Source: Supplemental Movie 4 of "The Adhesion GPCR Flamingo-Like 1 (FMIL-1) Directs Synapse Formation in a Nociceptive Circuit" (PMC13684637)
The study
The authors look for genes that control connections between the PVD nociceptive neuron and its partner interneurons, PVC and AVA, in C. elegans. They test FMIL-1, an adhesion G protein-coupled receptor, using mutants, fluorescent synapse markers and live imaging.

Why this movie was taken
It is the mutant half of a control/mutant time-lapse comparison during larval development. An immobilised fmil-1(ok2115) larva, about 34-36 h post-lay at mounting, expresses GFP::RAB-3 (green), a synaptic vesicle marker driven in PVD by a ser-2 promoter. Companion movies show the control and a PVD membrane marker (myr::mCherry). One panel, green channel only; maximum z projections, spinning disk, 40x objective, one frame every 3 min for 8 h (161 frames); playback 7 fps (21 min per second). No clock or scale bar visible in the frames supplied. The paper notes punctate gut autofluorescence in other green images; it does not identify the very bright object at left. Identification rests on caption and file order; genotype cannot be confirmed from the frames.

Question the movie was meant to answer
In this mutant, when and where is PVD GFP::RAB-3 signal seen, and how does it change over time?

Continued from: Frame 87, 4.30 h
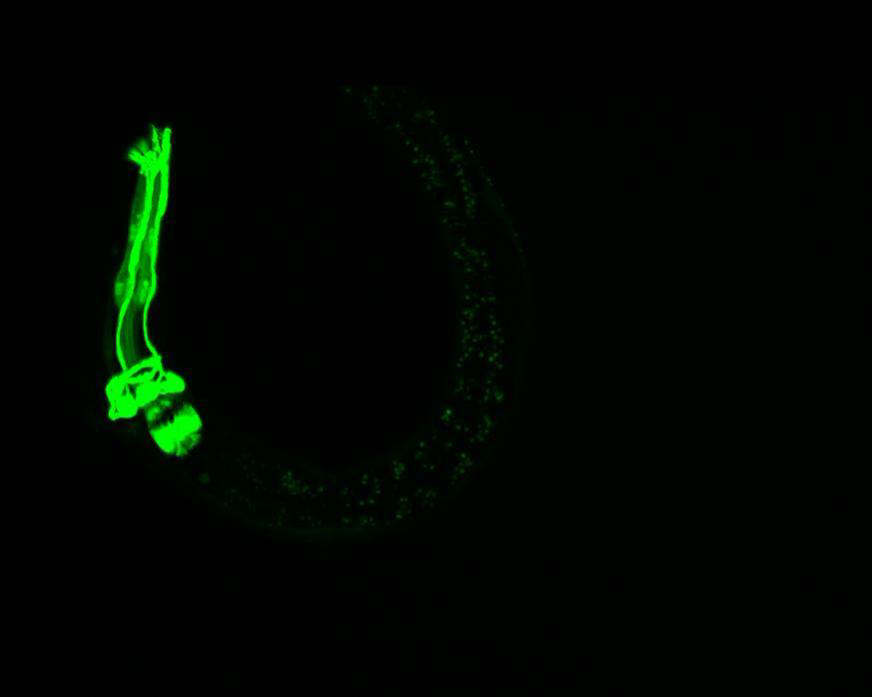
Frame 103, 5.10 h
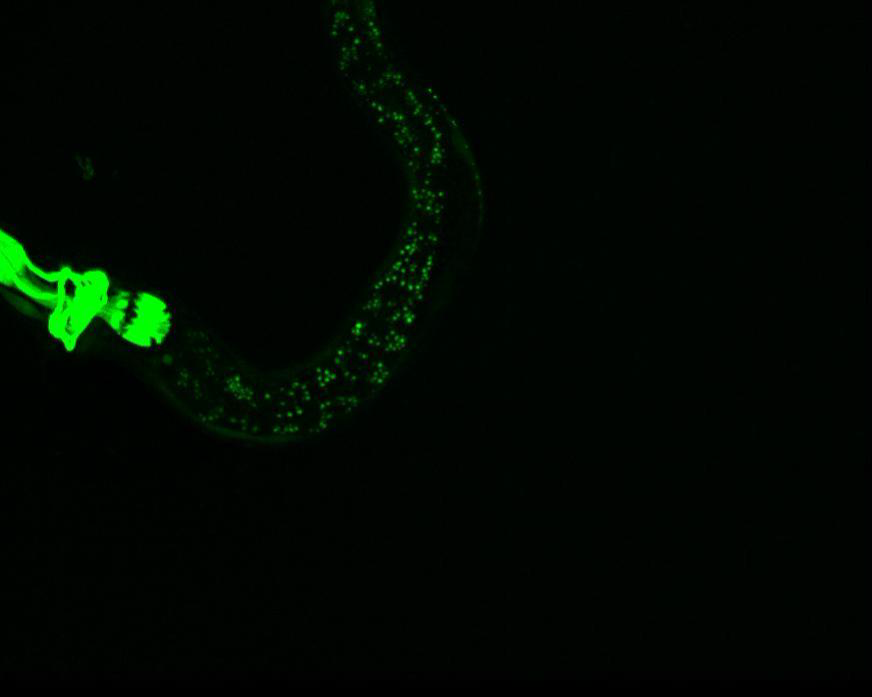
The larva bends its head outward again between 4.30 and 4.45 h and then drifts headward, carrying the nose out of view. At 4.75 h its tail curls over toward the head, bringing the gut's end and the thin, tapering tail into the field; three minutes later it has swung back. A sharper bend forms in the posterior trunk by 5.10 h. Body-wall muscle is therefore still contracting against the mount, and the tail is less restrained than the trunk.

The turned head clarifies its anatomy. The lobed cluster opens into a loop around the narrow pharyngeal isthmus, as expected of the nerve ring and nearby cell bodies, with sensory dendrites running forward from it. The striated bulb behind remains a good match for pharyngeal muscle. Label thus probably fills both neurons and muscle, which a single neuronal vesicle marker would not explain.

PVD's presynaptic row stays on the ventral edge beside the elongated swelling, with about seven dots in the same order as before. The gut granules brighten over the same period, so display or focus explains the row's clearer look. The dots keep their positions on the axon seen in the companion membrane-marker movie, whose length does not change, so both axon and clusters look stable.

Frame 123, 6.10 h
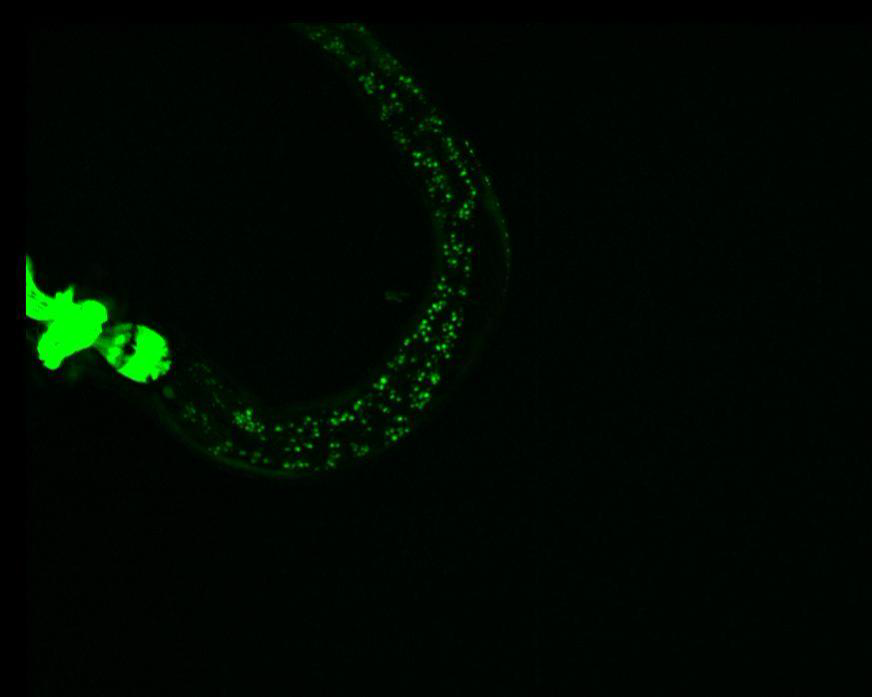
The larva swings its tail hard during this hour. At 5.65 h the posterior trunk curls over so far that the gut's end and the thin tail point back toward the head; by 5.70 h it has reopened, while posterior gut granules smear crosswise because the tail was still moving during that stack. A sharp posterior bend is left at 5.75 h and eases into a smooth arc by 6.10 h. These are reversible contractions of body-wall muscle. Small whole-body slides between frames are harder to read, because the shifting empty margins suggest that the movie was aligned after recording. The loop around the pharyngeal isthmus fills in only at 6.10 h, probably because the head rolled or shifted in depth, not because neurons remodelled.

PVD's presynaptic row stays on the ventral edge beside the elongated swelling and follows that edge through each flex. It still has about six or seven clear dots, with one fainter dot closer to the axon tip becoming discernible late in the hour. The dots' brightness relative to the gut shows no sustained rise, so little net GFP::RAB-3 accumulates. Stress or slowed growth in the mount could contribute to this as well as loss of FMIL-1.

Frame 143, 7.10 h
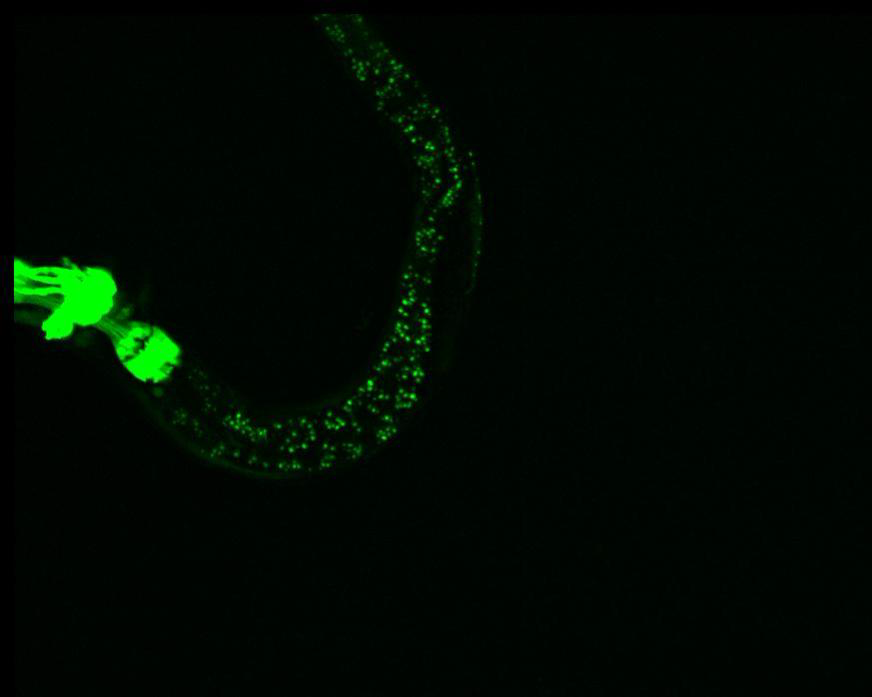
The larva bends repeatedly through this hour. Its head tilts outward at 6.30 h, and at 6.35 h the posterior trunk curls over toward the head, bringing the gut's end into view, then reopens by 6.45 h. Gut granules smear into streaks at 6.65, 6.80 and 7.05 h, along both mid-body and posterior trunk, and are round again in between. Body-wall muscle was thus moving tissue during those stacks, more often than in the first hours, perhaps as immobilisation weakens.

PVD's presynaptic row shows no net gain. About six clear dots stay on the ventral edge beside the elongated swelling, in the same order and over a similar extent, and they follow the edge through each bend. They overlie the axon in the companion membrane-marker movie, so GFP::RAB-3 clusters are held in place while the body flexes. Whether the lack of further accumulation reflects FMIL-1 loss or mounting stress cannot be separated in this larva.

The nerve-ring loop opens, fills, reopens and fills once more by 7.10 h, supporting a change in head roll or depth over remodelling. Several parallel strands now run forward from it; if all are dendrites, the paired OLL neurons alone would not account for them, though pharyngeal tissue could contribute.

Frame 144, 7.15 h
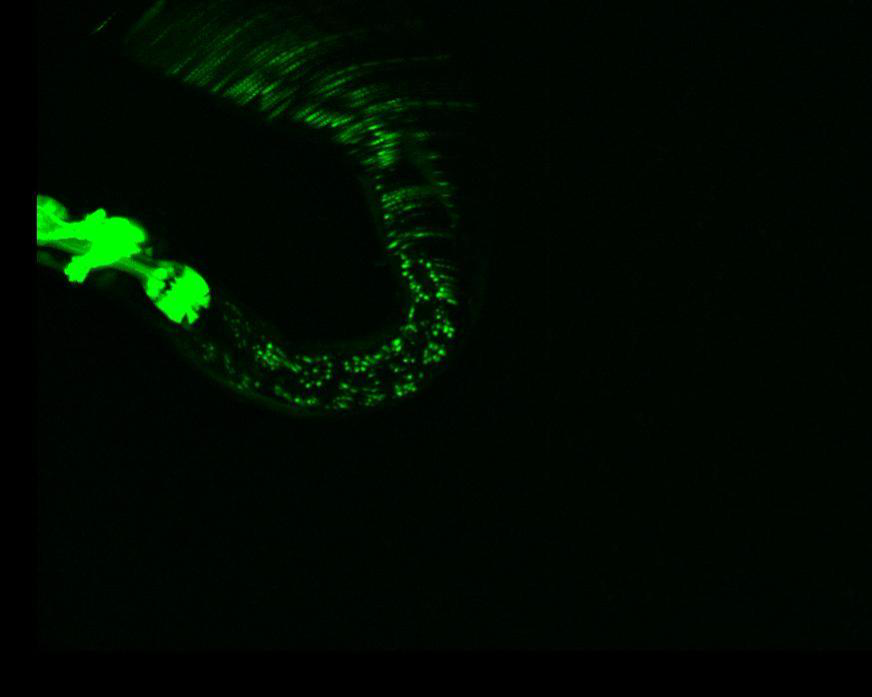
The larva makes one of its most vigorous movements, swinging its posterior trunk toward the head side and tightening into a hook, as it did at 4.75, 5.65 and 6.35 h. This time the swing is caught in mid-motion by the gut granules: toward the tail they are drawn into long streaks running mostly across the body, shortening to round or slightly stretched dots in the anterior trunk. Many streaks are beaded, as expected if the same granule was caught at successive positions while one stack was collected. The tail half therefore pivoted around mid-body within that stack, probably through contraction of body-wall muscle along the inner, dorsal side of the bend. This may be an escape attempt or waning immobilisation. It strengthens the evidence for active muscle, since stage drift would not bend the body or smear only its rear.

The striated terminal bulb stays sharp, while the neuron cluster ahead of it changes outline, probably as the head rolls.

PVD's puncta cannot be scored: its cell body and axon are smeared by the same swing in the companion membrane-marker movie, so the dots' disappearance is not vesicle loss.

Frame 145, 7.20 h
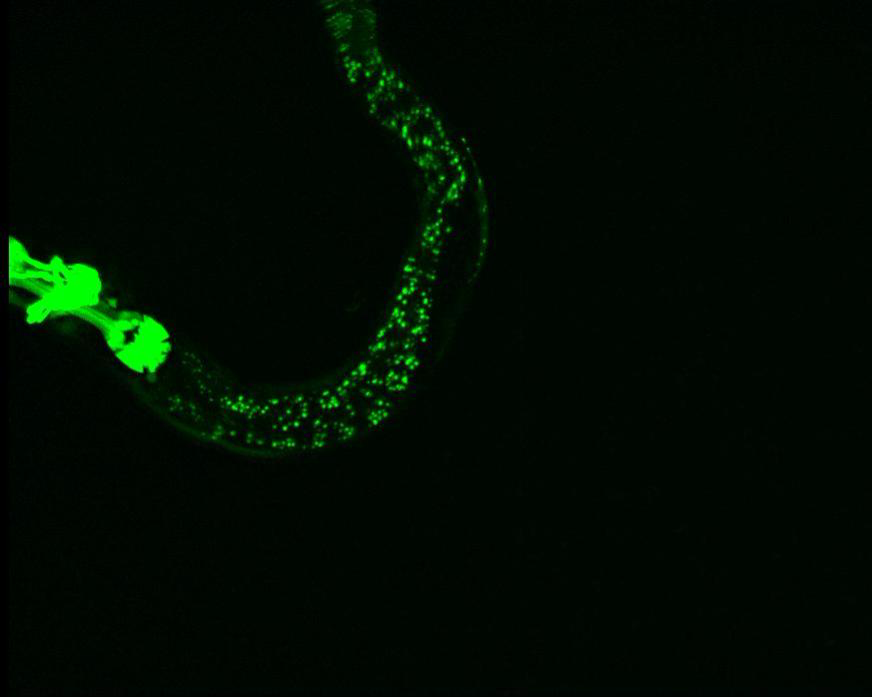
The larva relaxes out of its tight hook within three minutes, probably as the body-wall muscles on the inner side of the bend let go. Gut granules are round again through most of the trunk, so the tissue came through the contraction intact. Short crosswise streaks remain only at the most posterior part in view, meaning the tail was probably still moving during this stack.

PVD's presynaptic row returns on the ventral edge as a thin, faintly continuous line with about six dots, the same number as before the swing. Its loss at 7.15 h was therefore smearing or displacement. The axon and cell body are also intact in the companion membrane-marker movie, with the dots strung along the axon, so the GFP::RAB-3 clusters and their neurite both withstood the bend. A granule-free space, perhaps the gonad, separates the row from the intestine. The faint line between dots may be marker along the axon or edge glow seen better in this posture, so no growth can be claimed.

The dark gap in the terminal bulb changes shape, through head roll or possibly pharyngeal muscle movement; one frame cannot show pumping.

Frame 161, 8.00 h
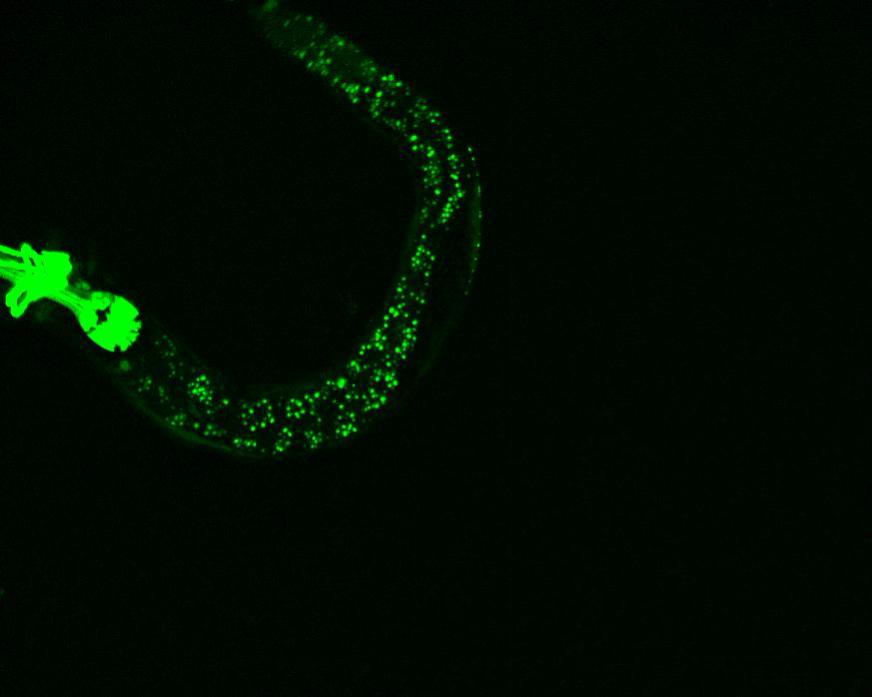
PVD's presynaptic row ends the recording with about seven GFP::RAB-3 dots on the ventral edge of the posterior trunk, strung along the axon that the companion membrane-marker movie shows. The dots keep their order and overall brightness relative to the gut, with at most one faint dot added near the axon tip, so vesicle accumulation has stayed nearly level since about 3.5 to 4 h. The control larva, with an axon of similar length on its recording, ends with about fifteen dots and roughly three times the summed punctum signal. Accumulation is thus weaker in this mutant, but one animal of each genotype cannot prove that FMIL-1 loss is the cause.

The larva still moves strongly. At 7.50 h its trunk opens out widely and the head leaves view, then it curls back within three minutes; it opens again at 7.85 h, when mid-body granules smear crosswise, and is curved once more by 8.00 h. Body-wall muscle was probably bending the animal, though alignment may exaggerate the displacement. The row stays on the ventral side throughout.

Some anterior gut granules now ring dark round spaces, probably intestinal nuclei, which strengthens their assignment to gut cells.

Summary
PVD neurons sense harsh touch and send axons to the ventral nerve cord, where they contact AVA and PVC. GFP::RAB-3 reports synaptic vesicles gathering there, but not working synapses. At 0.00 h no row of puncta is visible. The trunk is lost from 1.15 to 1.30 h, probably through defocus, and returns at 1.35 h, when the companion membrane-marker movie of the same larva first shows PVD's cell body clearly. That marker shows the commissure by 1.85 h and an axon that does not clearly lengthen after 2.35 h. Two GFP::RAB-3 dots appear on this axon around 2.0 h, five or six by 3.35 h and about seven by 3.7 h; they then keep their order, with little net gain, until 8.00 h. Body-wall muscle stays active: the tail curls toward the head at 4.75, 5.65, 6.35 and 7.15 h, and the trunk opens out at 7.50 and 7.85 h. The gut granules look brighter from about 1.75 h, mostly through display scaling. The intense head label probably fills neurons around the nerve ring and the terminal bulb muscle.

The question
PVD's GFP::RAB-3 signal is a thin row of dots on the ventral edge of the posterior trunk, beside a granule-free space that may be the gonad. It lies on PVD's axon, as the companion membrane marker shows. It becomes detectable at about 2.0 h nearest the point where the axon enters the cord, spreads toward the axon tip until about 3.5 h, then stays nearly level. Edge glow, scaling and focus could hide fainter, earlier dots, and 1.15–1.30 h and 7.15 h cannot be scored. In the control movie, dots are visible by about 1.05–1.5 h, number about eight at 2.00 h and reach about fifteen at 8.00 h, with roughly three times the summed signal relative to gut granules, on an axon of similar recorded length. So this mutant's PVD grows an axon and forms clusters, but fewer and dimmer ones. With one animal per genotype, possibly of slightly different age, this is a difference between two larvae and not proof of FMIL-1's role.

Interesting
1. The axon reaches its final length in this recording before most clusters appear, and GFP::RAB-3 fills it from its near part outward. Weak accumulation here therefore need not come from a short axon. Confidence is moderate for the order and low for the cause. Counting puncta per axon length in many control and mutant larvae matched by gonad stage, with an active-zone marker, would test it.

2. The dots keep the same order for more than four hours, through repeated bending, beside the lens-shaped space. Presynaptic sites may be anchored early, so that a missing site is not added later. Confidence is moderate for the stability. AVA/PVC markers would show whether each dot faces a partner, and photobleaching single dots would show whether vesicles still exchange.

3. The larva moves little until 3.70 h, then lurches with a collar-like fold on its anterior trunk and bends often afterwards. This could be weakening immobilisation, an escape response or behaviour around a moult. I am confident of the movement but not its cause. Faster brightfield imaging of control and mutant larvae, scoring pumping and cuticle shedding, would separate these.

